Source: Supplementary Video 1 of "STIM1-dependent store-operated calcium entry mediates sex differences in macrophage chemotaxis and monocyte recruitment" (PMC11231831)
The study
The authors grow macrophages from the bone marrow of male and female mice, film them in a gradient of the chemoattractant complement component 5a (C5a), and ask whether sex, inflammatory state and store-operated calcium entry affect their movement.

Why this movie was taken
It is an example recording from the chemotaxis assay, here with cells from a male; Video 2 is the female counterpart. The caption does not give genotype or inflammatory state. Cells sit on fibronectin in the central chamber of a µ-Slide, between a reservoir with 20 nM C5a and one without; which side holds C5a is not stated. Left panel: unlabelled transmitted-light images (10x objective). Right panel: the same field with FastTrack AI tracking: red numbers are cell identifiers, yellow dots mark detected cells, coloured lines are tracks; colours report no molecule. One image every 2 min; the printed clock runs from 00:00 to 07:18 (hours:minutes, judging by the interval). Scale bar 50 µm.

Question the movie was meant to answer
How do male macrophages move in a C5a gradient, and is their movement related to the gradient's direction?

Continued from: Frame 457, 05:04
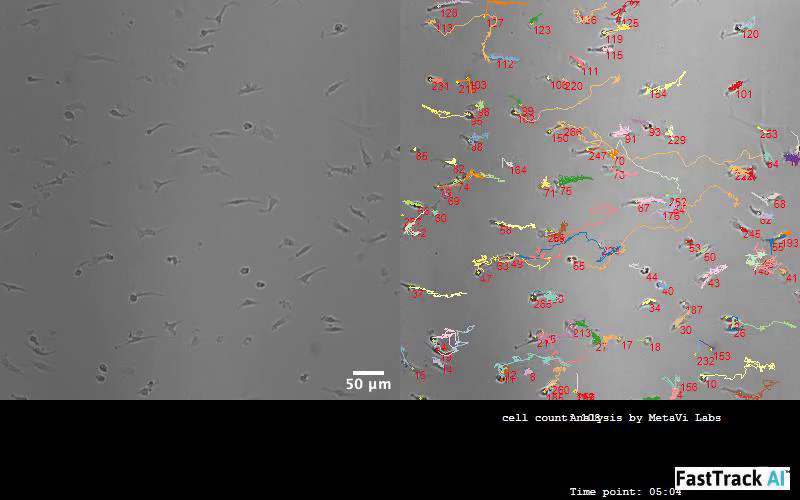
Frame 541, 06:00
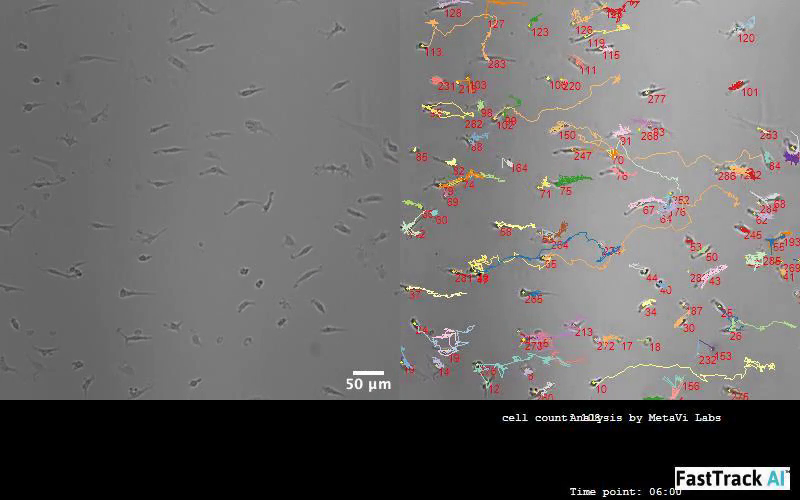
Cell 10 shows how far a macrophage can travel once its front stays stable. It covers roughly 175 µm in 56 minutes (about 3 µm/min), along the shared heading in one shallow arc and mostly clear of neighbours. That is well above the average of about 1.25 µm/min reported for mouse BMDMs in an imposed C5a gradient (PMC13061319). Steady C5aR1–PI3K–Rac bias would support such a run, perhaps reinforced by polarity memory.

Most others remain intermittent. Cell 65 gains about 40 µm by 05:22, then stays put although no large neighbour blocks it, so contact is not the only cause of stalling. Cell 150 also stalls, while 113 turns largely crosswise. The track of 95 returns about 60 µm along the heading, so its earlier reverse run was either temporary or an identity error. Cell 49 joins the 47/63 cluster by about 05:22. An elongated cell, numbered 281, then reaches out on the cluster's leading side, suggesting that crowding slows but does not abolish front formation.

Round cell 93 loses its dark profile, but not by spreading: a pale, flattened neighbour touches it by about 05:16–05:20, covers it, and by 05:36 only a broad granular cell with a dark speck remains. Engulfment is likely. The body held since about 03:14 at 120 also breaks up near 05:20, leaving its captor elongated. Cells 44 and 40 stay dark and put.

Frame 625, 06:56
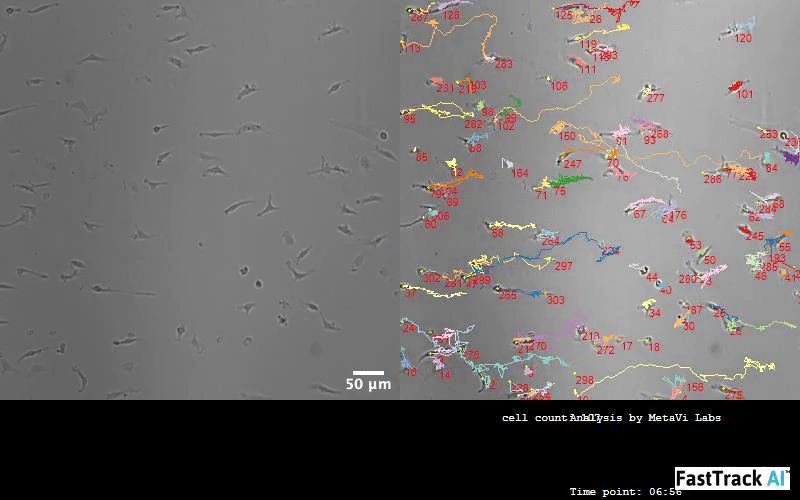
The macrophages continue migrating along the shared heading, but advance of the front and release of the rear can come apart. Cell 265 carries its body about 40 µm forward while its rear tip stays almost fixed, stretching the tail to roughly 90 µm. Its front probably has good integrin traction, while rear adhesions resist myosin-driven retraction. Identifier 303 at that tail tip is probably a duplicate detection.

Cell 65 ends its long stall after about 06:18 and covers some 70–80 µm to reach the 47/49 cluster by about 06:40. It regains its old heading, so the stall had not erased its bias; C5aR1 gradient sensing or polarity memory could explain this. An elongated cell, apparently 281 relabelled 302, pulls some 50 µm ahead of the cluster, so its extension becomes real escape.

Cells 95 and 113 also gain roughly 30–45 µm, whereas 10 disappears at the field edge, so its run cannot be followed. Cells 44, 40 and 101 stay put: the directional response remains confined to a subset.

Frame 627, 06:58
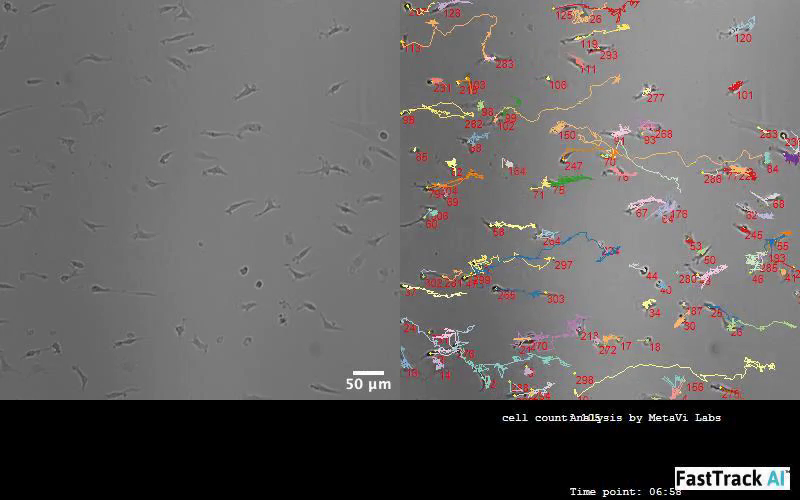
The macrophages mostly reshape rather than travel in these two minutes, and polarity shows first as protrusion. Cell 277, stubbier before, draws out a process about 10 µm long obliquely toward the favoured side while its body stays put. The elongated cell labelled 93 and 268 puts out a shorter one along the heading toward 91. It is the macrophage that covered round 93 an hour and a half earlier, and dark granules still lie inside its outline, probably remains of that cell. Taking up a corpse has therefore not stopped it from forming a front. Both processes could be new actin-driven fronts under C5aR1–Rac bias, but one interval cannot show whether traction will follow, and 67 kept such a process for hours without much body movement.

Cell 71 shifts roughly 5 µm along the heading, near tracking error. Cell 265 moves its body only slightly while its tail tip stays fixed, so the rear is still held, presumably by adhesions that contraction has not yet broken.

Cells 44 and 40 stay round. Identifier 284 vanishes beside 68 without visible cell loss, so it was probably a duplicate. The directional evidence is unchanged.

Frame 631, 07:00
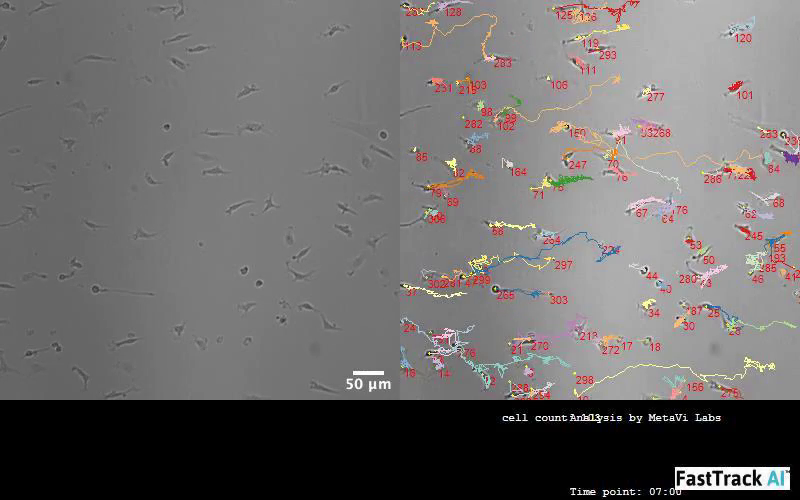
The macrophages again mostly stay in place, and the sharpest change is in adhesion rather than travel. Cell 150, elongated with a tail at 06:58, is now a single dark, round body whose centre lies about 15 µm against the shared heading, toward that tail. No elongated cell remains beneath or beside it, so a loose cell landing next to 150 is unlikely. The cell has probably let go at its front and contracted onto its rear adhesion, as 36 did, and its long stall is turning into lost adhesion. Dying is another possibility, because several round cells in this field later collapsed.

The single elongated cell carrying labels 93 and 268 lies along the heading, with dark granules still in its body. Cell 277 keeps its oblique process without moving its body. Cell 265 looks compact at the front while its thin tail stays stretched and fixed, so rear adhesions still resist contraction.

The track of an elongated cell near 98 ends at the field edge although part of the cell remains visible, so this is lost tracking, not death. The directional evidence is unchanged.

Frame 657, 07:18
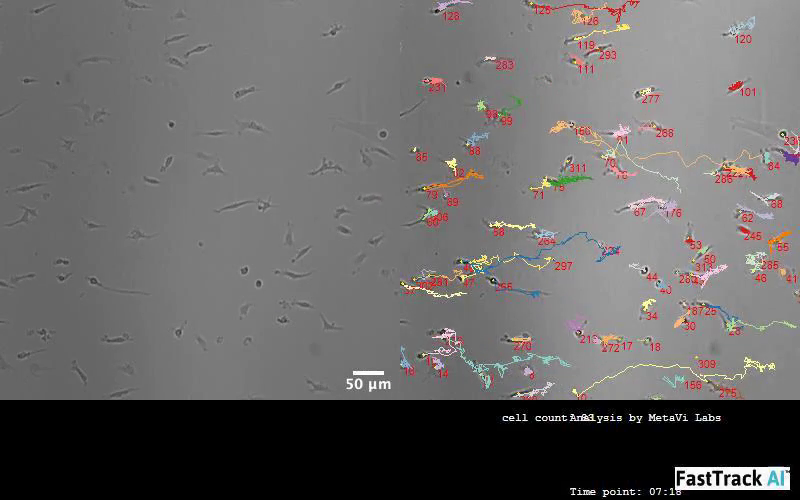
The macrophages end as they have behaved for hours: a few gain ground along the shared heading while most hold position. The cells labelled 302 and 281 each advance roughly 15–20 µm, and one at the trailing side of the 47/49 cluster moves about as far. Cell 176 closes on 67, which lies ahead of it and still does not travel.

Cell 265's body shifts about 15 µm, mostly crosswise and by about 07:10, then pauses. Its tail stays stretched to about 90 µm, so rear adhesions still resist contraction while the front reorients. Cell 150 remains mostly dark and rounded, wobbling in place without dividing or rebuilding a front, so its rounding is more than a brief contraction; whether it will recover or die is open. Label 93 vanishes and leaves 268 on the one elongated, granule-bearing cell.

The falling count reflects dropped tracks but also real losses, since round cells have collapsed or disappeared into neighbours. Overall, a subset moves intermittently with a shared bias, as expected of C5aR1-guided chemotaxis; without knowing the C5a side, attraction cannot be proved here.

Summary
These male macrophages crawl on fibronectin. In macrophages generally, C5aR1 signals through Gi, PI3K and Rac to extend an actin-rich front, integrins provide grip, and myosin pulls in the rear. No signalling is visible here, only its possible outcome in shape and movement.

For the first half hour, most cells reshaped and stayed within about a body length of their starting place, though 42 was already travelling. By 01:24 a subset made real runs, and by 01:52 several shared a heading. Runs were intermittent: cells paused, veered, stalled against neighbours and sometimes reversed, as 150 did after 02:52, then often regained the heading. New travellers joined late, including 113 and 102 by 03:44 and 10, which covered roughly 175 µm between 05:04 and 06:00. At 07:18 a few still advanced while many stayed local.

A second activity ran alongside. Many cells that rounded later collapsed into small pale remnants, and macrophages crawled to dark round cells, held them for minutes to hours and remained after the dark bodies faded. No division producing spread daughters was recognised. The tracker's falling count reflects this loss as well as dropped or duplicate labels and cells leaving the field.

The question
The movie answers this partly. The macrophages move intermittently, and those that travel far mostly share one heading. Among cells that could be followed for an hour, the mean net shift was only about 4–9 µm per hour, always along this heading; of 34 hourly displacements above 25 µm, 29 lay within 45° of it. Tracks at 01:52 (42, 114, 150), 03:20 (47, 65), 05:04 (49, 102) and 07:18 (10, 58, 119) show this, and a stationary background and cell 101 argue against bulk drift. Repeated return to the heading, and recruitment of once-crosswise 113, fit gradient sensing better than random stimulated movement. However, the C5a side is not stated, so attraction cannot be distinguished from repulsion or another directional cue. There is no uniform-C5a or C5a-free control, identities are uncertain in clusters, and sex, inflammatory state and calcium entry cannot be compared in one movie.

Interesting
First, some macrophages appear to clear dying neighbours while in the chemotaxis assay. Cell 51 reached round 49 by 00:24 and the pair stayed together until the dark body faded at 02:08; 94 with 88, 108 with 100, and the cell that covered 93 near 05:20 behaved alike. BMDMs ingest apoptotic and necrotic cells through phosphatidylserine, MerTK and Rac1 (PMC6396166). I am confident of contact and fading, moderately of engulfment, because 49's partner later left a remnant. Such cells stay put or follow corpses, which could dilute the measured chemotaxis. Annexin V, a pH-sensitive corpse label and a viability dye would test it.

Second, rounding has different outcomes. Cell 36 compacted by 03:40 and elongated by 03:54, so brief compaction can be reversible, but 17, 18, 73, 99, 116 and 123 rounded and ended as shrunken, stationary remnants, probably by rupture. I am fairly confident of this difference, less of the mode of death.

Third, front advance and body transport can separate, and runs can start late. Cell 67 kept a process for hours with little body movement, 265 stretched its tail to about 90 µm, and 10 shifted only about 50 µm in its first 3 h 40 min. Adhesion release may limit the first two. A changing gradient could contribute to the delay: mouse BMDMs deplete C5a by C5aR1-dependent endocytosis and sharpen imposed gradients (PMC13061319). My confidence in that cause is low. Labelled paxillin with traction microscopy, and fluorescent C5a, would help.

